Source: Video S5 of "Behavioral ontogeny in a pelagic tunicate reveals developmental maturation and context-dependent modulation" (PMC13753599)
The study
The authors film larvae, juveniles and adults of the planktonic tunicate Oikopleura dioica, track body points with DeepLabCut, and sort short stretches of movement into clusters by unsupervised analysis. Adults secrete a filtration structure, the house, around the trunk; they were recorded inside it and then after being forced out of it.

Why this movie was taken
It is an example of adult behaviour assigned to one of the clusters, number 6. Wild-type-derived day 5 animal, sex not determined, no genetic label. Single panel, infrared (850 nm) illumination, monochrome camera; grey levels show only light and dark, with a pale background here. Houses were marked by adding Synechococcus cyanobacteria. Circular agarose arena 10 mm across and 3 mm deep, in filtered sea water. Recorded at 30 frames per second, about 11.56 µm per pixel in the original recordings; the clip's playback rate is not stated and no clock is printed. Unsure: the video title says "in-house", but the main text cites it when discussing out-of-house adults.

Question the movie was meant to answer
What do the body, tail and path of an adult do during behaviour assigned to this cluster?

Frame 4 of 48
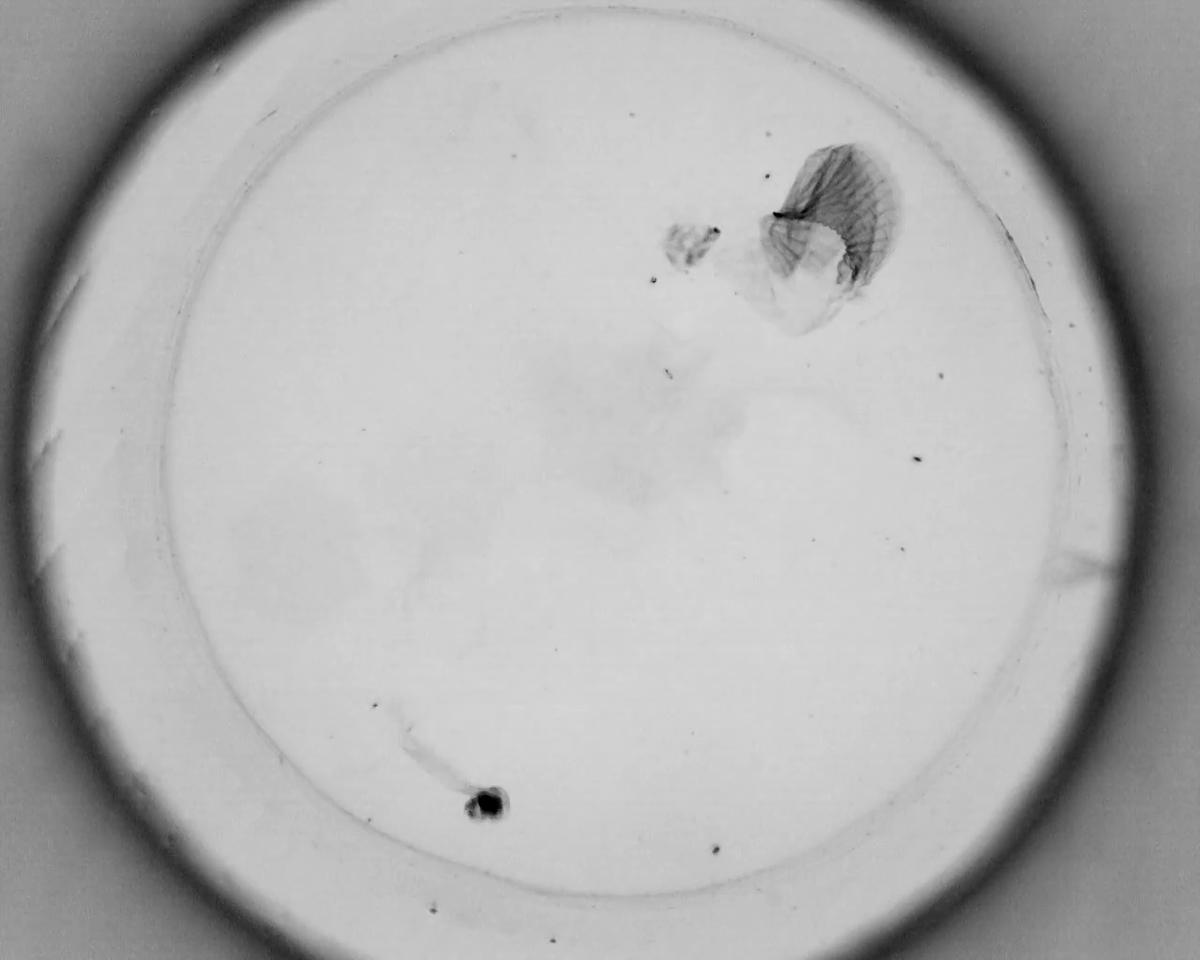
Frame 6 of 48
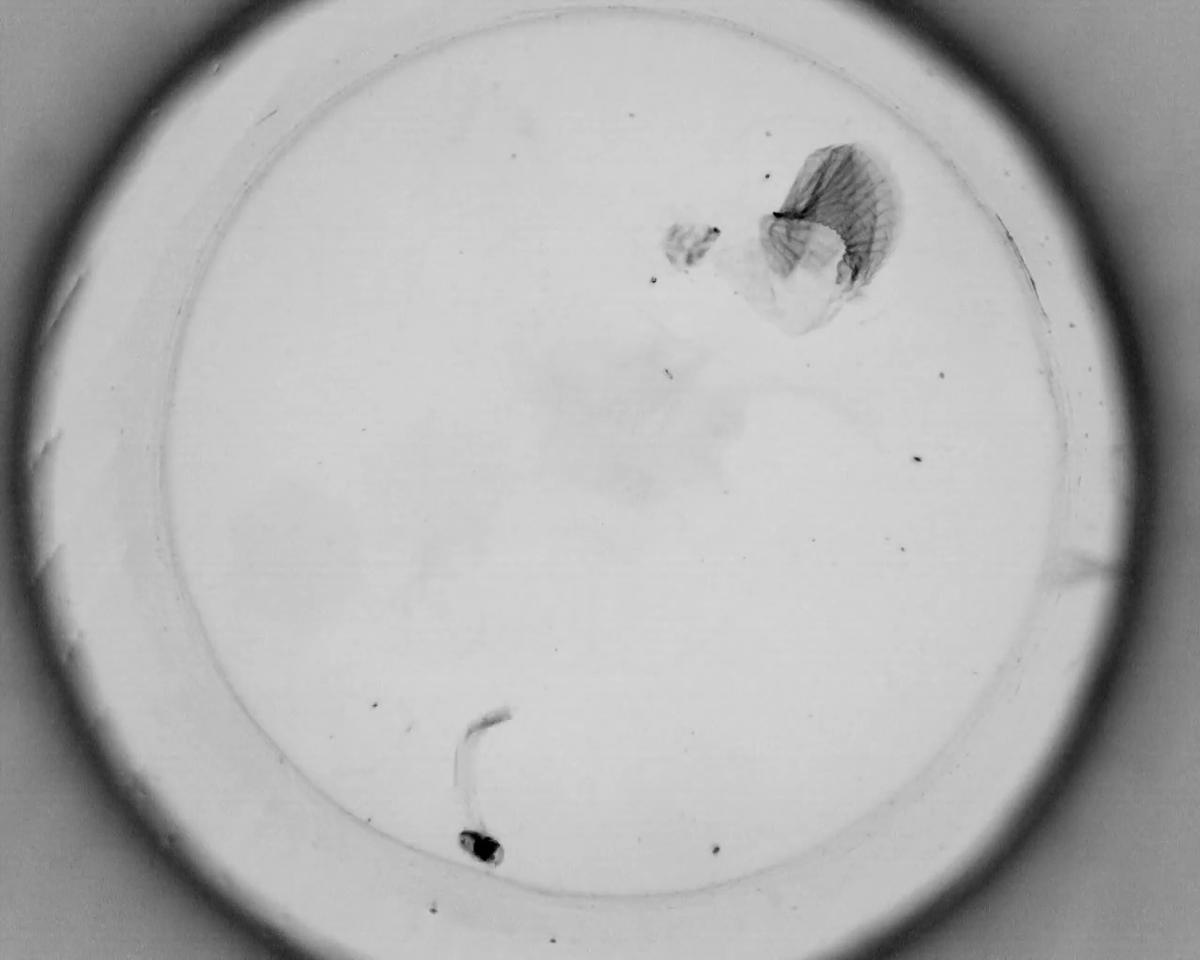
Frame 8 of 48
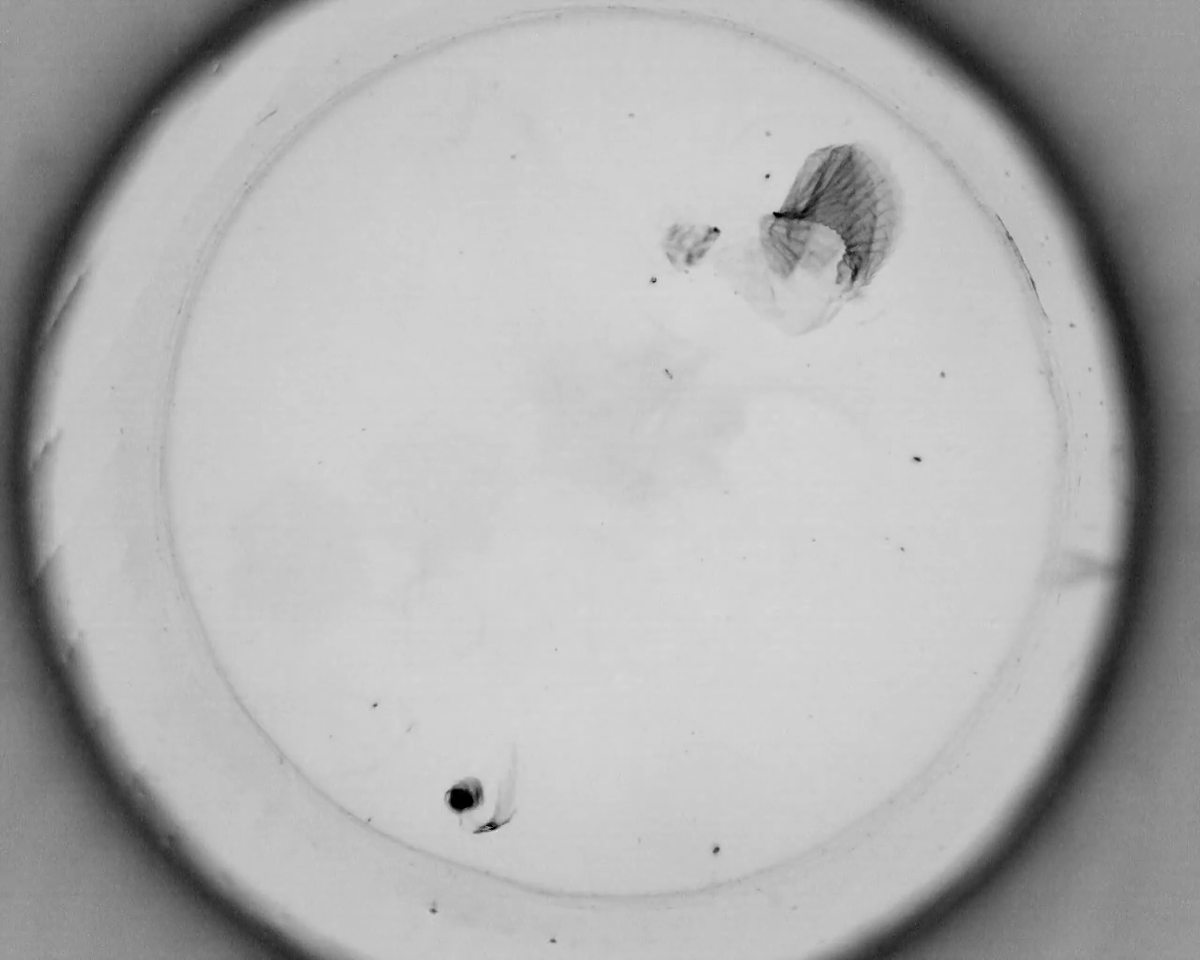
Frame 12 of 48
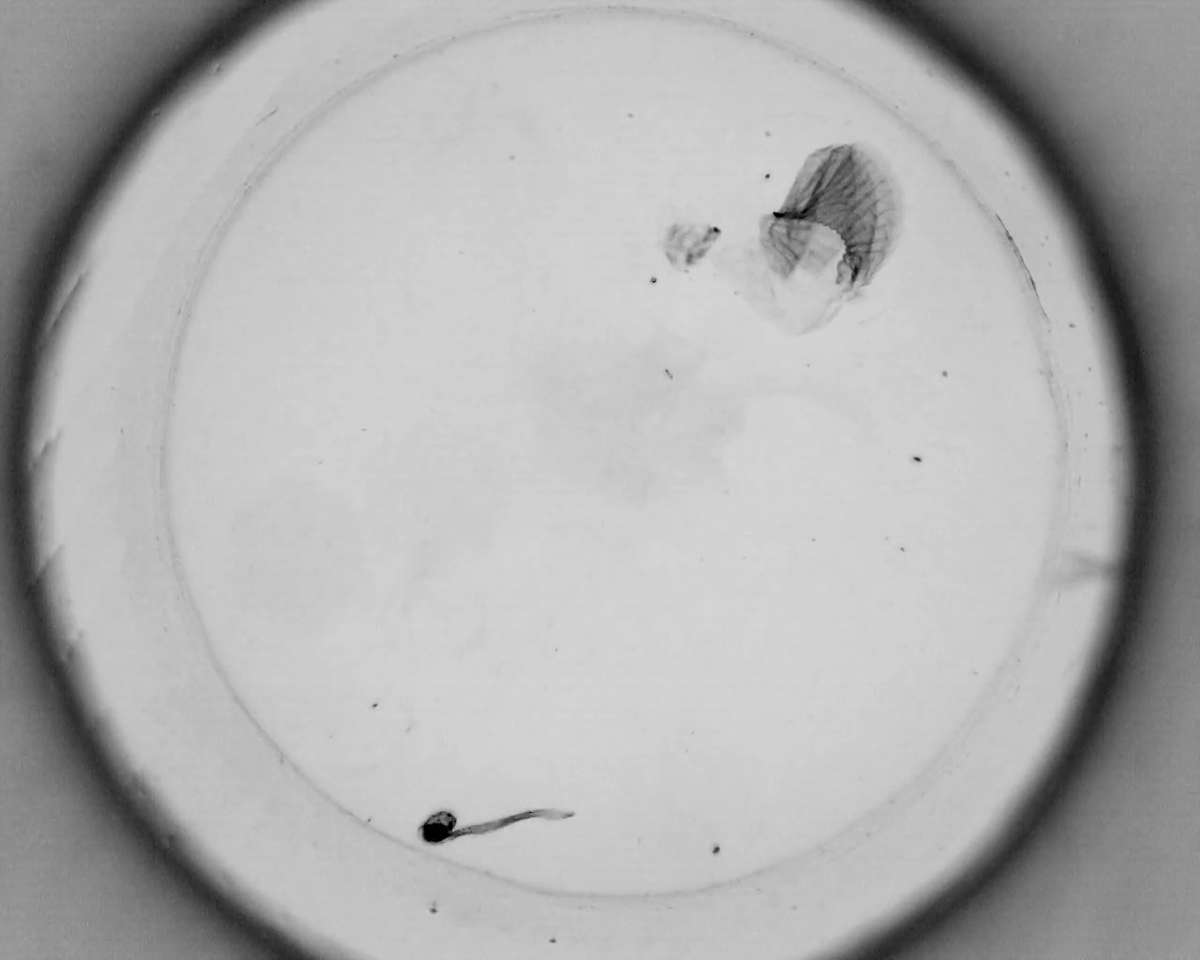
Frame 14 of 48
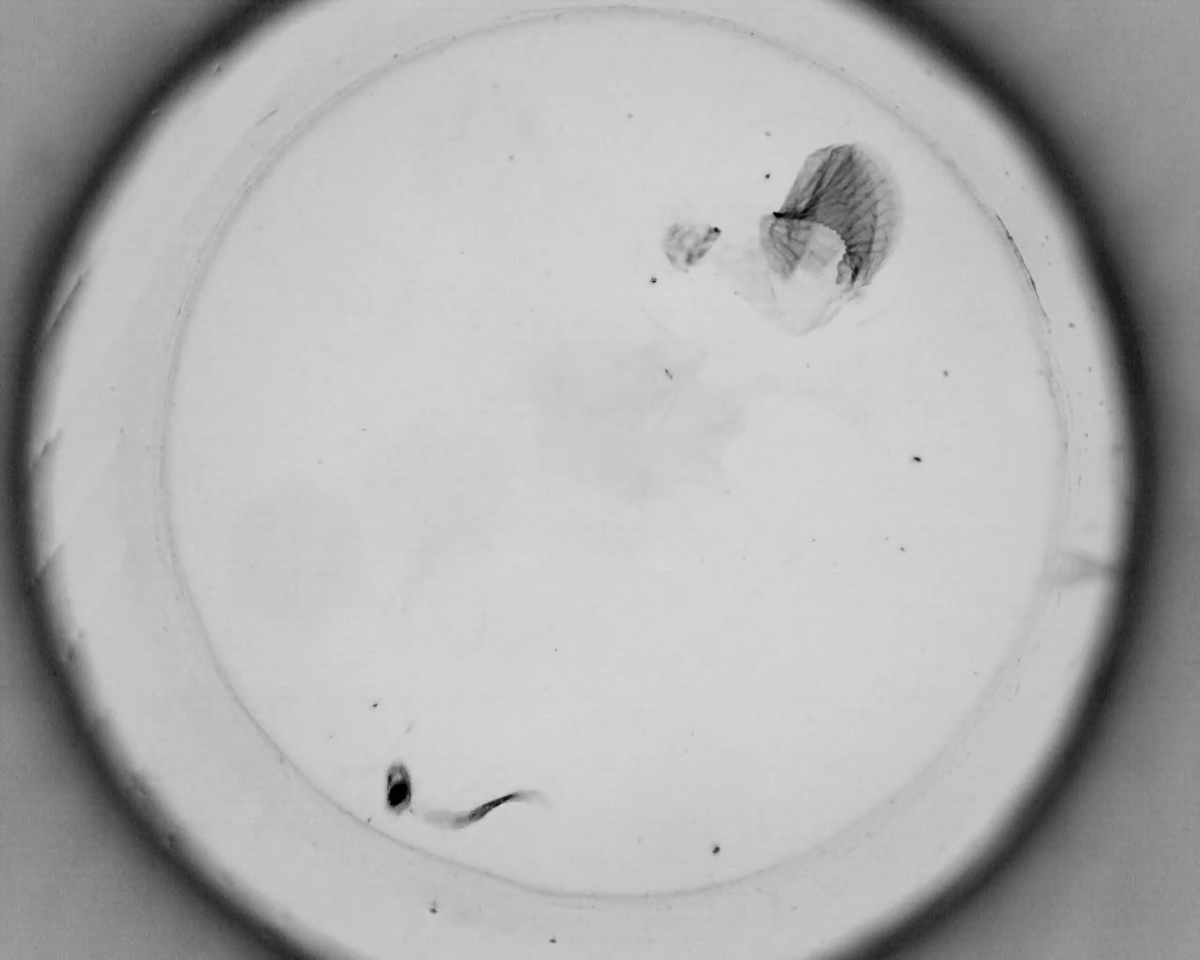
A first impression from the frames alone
The apparent rocking is a near-stationary pivot that reverses the animal's course. Seen: the tail axis swings the same way through most of these frames. It points back toward the early-path side at frame 4, roughly inward at frames 6-7, obliquely toward the other side at frame 9, and almost along the wall at frame 12. Until frame 13 the trunk stays within about a trunk length of one place. The animal had travelled one way along the wall in frames 1-4 and leaves the opposite way from frame 14. Inference: the repeated same-side hooks are steering strokes that ratchet the body round, giving a run-pivot-run-stop sequence. The notes described these frames as unproductive recoil. An organised reorientation would give the one-sided hooks a function and could be a distinct behavioural module inside this cluster example.

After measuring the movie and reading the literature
Oikopleura's tail swings round before it reverses course
In one event in one animal, a house-less Oikopleura adult stays beside the arena wall for about a third of a second (at the stated 30 frames/s) while the direction of its tail swings through about 130 degrees, then leaves the opposite way; the tail bends to both sides, so the proposed one-sided steering stroke is not supported.

An adult Oikopleura without its house moves along the arena wall, hesitates, and leaves the other way. The first reader saw an organised pivot driven by repeated same-side tail hooks. The evidence is one event in one animal; it was not repeated in either of two comparable movies, and no high-speed or two-view footage exists to test the cause.

The hesitation and reversal are real. The trunk goes right for four frames, stays within about 1.3 trunk lengths through frame 13, then departs left and up the wall. The tail's mean direction swings 132 degrees clockwise in frames 4-14, almost monotonically (tau -0.89). A drifting speck advances evenly, excluding large gaps. "Unproductive recoil" is therefore too dismissive.

The proposed mechanism is not supported. Of seven strong bends, four are negative and three positive. Bend does not predict the direction step in the same frame; with a one-frame lag there is a near-significant link, so some stroke-driven turning remains possible. The trunk flips between frames 4 and 5, shows no net trend in frames 5-14, and turns 170 degrees only during the later run. Yet the tail's direction relative to the trunk also trends only weakly (tau -0.47, p=0.07), so I cannot establish that the tail sweeps past an unturning trunk. Because this tail joins ventrally and beats dorsoventrally, roll could contribute; one camera cannot measure it. The wall may contribute too: the trunk edge comes within 2 px of it at frame 7, but is 34-48 px clear at frames 8, 10 and 11.

In a second out-of-house animal, ten of ten strong bends shared one sign without a lasting change of tail direction, so same-sided bends need not turn the animal. That animal made one different reversal, with its tail end-on to the camera. A third movie has none. The in-house animal does not travel.

The source paper plots tracks with sharp turns near the wall (S4A; S8C) but does not describe this manoeuvre. Cluster 6 is marked by speed and acceleration, not tortuosity (S6), and 6-Hz, 3-second processing would blur so short an event. The nearest other paper opened, a high-speed tail study, mentions no turning in the passages read.

I judge this an ordinary wall-side change of course made with bends to both sides, seen once. An active turn or roll remains untested.

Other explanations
1) Active near-stationary pivot, about 0.2. For: 132-degree directional swing then reversed exit. Against: bends of both signs, no net trunk yaw in frames 5-14, 0 of 2 repeats. Turning by timing or amplitude of two-sided strokes is not excluded. 
2) Passive wall deflection alone, about 0.1. For: trunk edge within 2 px of the wall at frame 7 and within 8-18 px at 5, 6, 9, 12, 13. Against: 34-48 px clear at frames 8, 10, 11 while the swing continues. 
3) Pure unproductive recoil, about 0.05. For: 229 px path for about 40 px net. Against: directional swing, reversed exit. 
4) Aliasing or frame order, about 0.05 for the net swing and reversal (speck clock). Aliasing does make stroke count and stroke order unreliable, which also weakens the alternation argument.

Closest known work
Nearest opened: PMC13753599 (source). Same: house-less adults near walls, tracks with sharp turns, angular velocity, two-sided beating. Different: no frame-level account of a reversal. What is left as new: one frame-level description of a wall-side reversal with tail direction swinging before the run. PMC10688231 (opened by keyword passages): high-speed O. dioica tail kinematics with one free-swimming animal; the passages seen describe no turning. Kreneisz & Glover's movement categories are known here only through the source; the paper was not found, so not read. Other searches returned no match by title or opening; weak evidence of absence.

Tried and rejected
First tail segmentation failed in frames 6, 7, 11, 20 and its trunk polarity was contaminated by the tail base; replaced. Trunk polarity is weak at frame 4 (offset 0.3 px), and the trunk is foreshortened at 4, 8, 12 (aspect ratio about 1.25); dropping these leaves no trend. An alternative polarity measure gave tau +0.29 for frames 5-14, also not a clockwise turn. Trunk angle did not track bend (rho -0.002 from my manual angles), so 'counter-rocking' is descriptive, not shown to be coupled to strokes. The mmc11 tracker locked onto the cast house twice; the third attempt's 40 reversals still include jumps to the house and are not used. Pivot search hits: 29 overlapping windows in the main movie (1 event), 27 in mmc20 (1 event), 0 in mmc21.

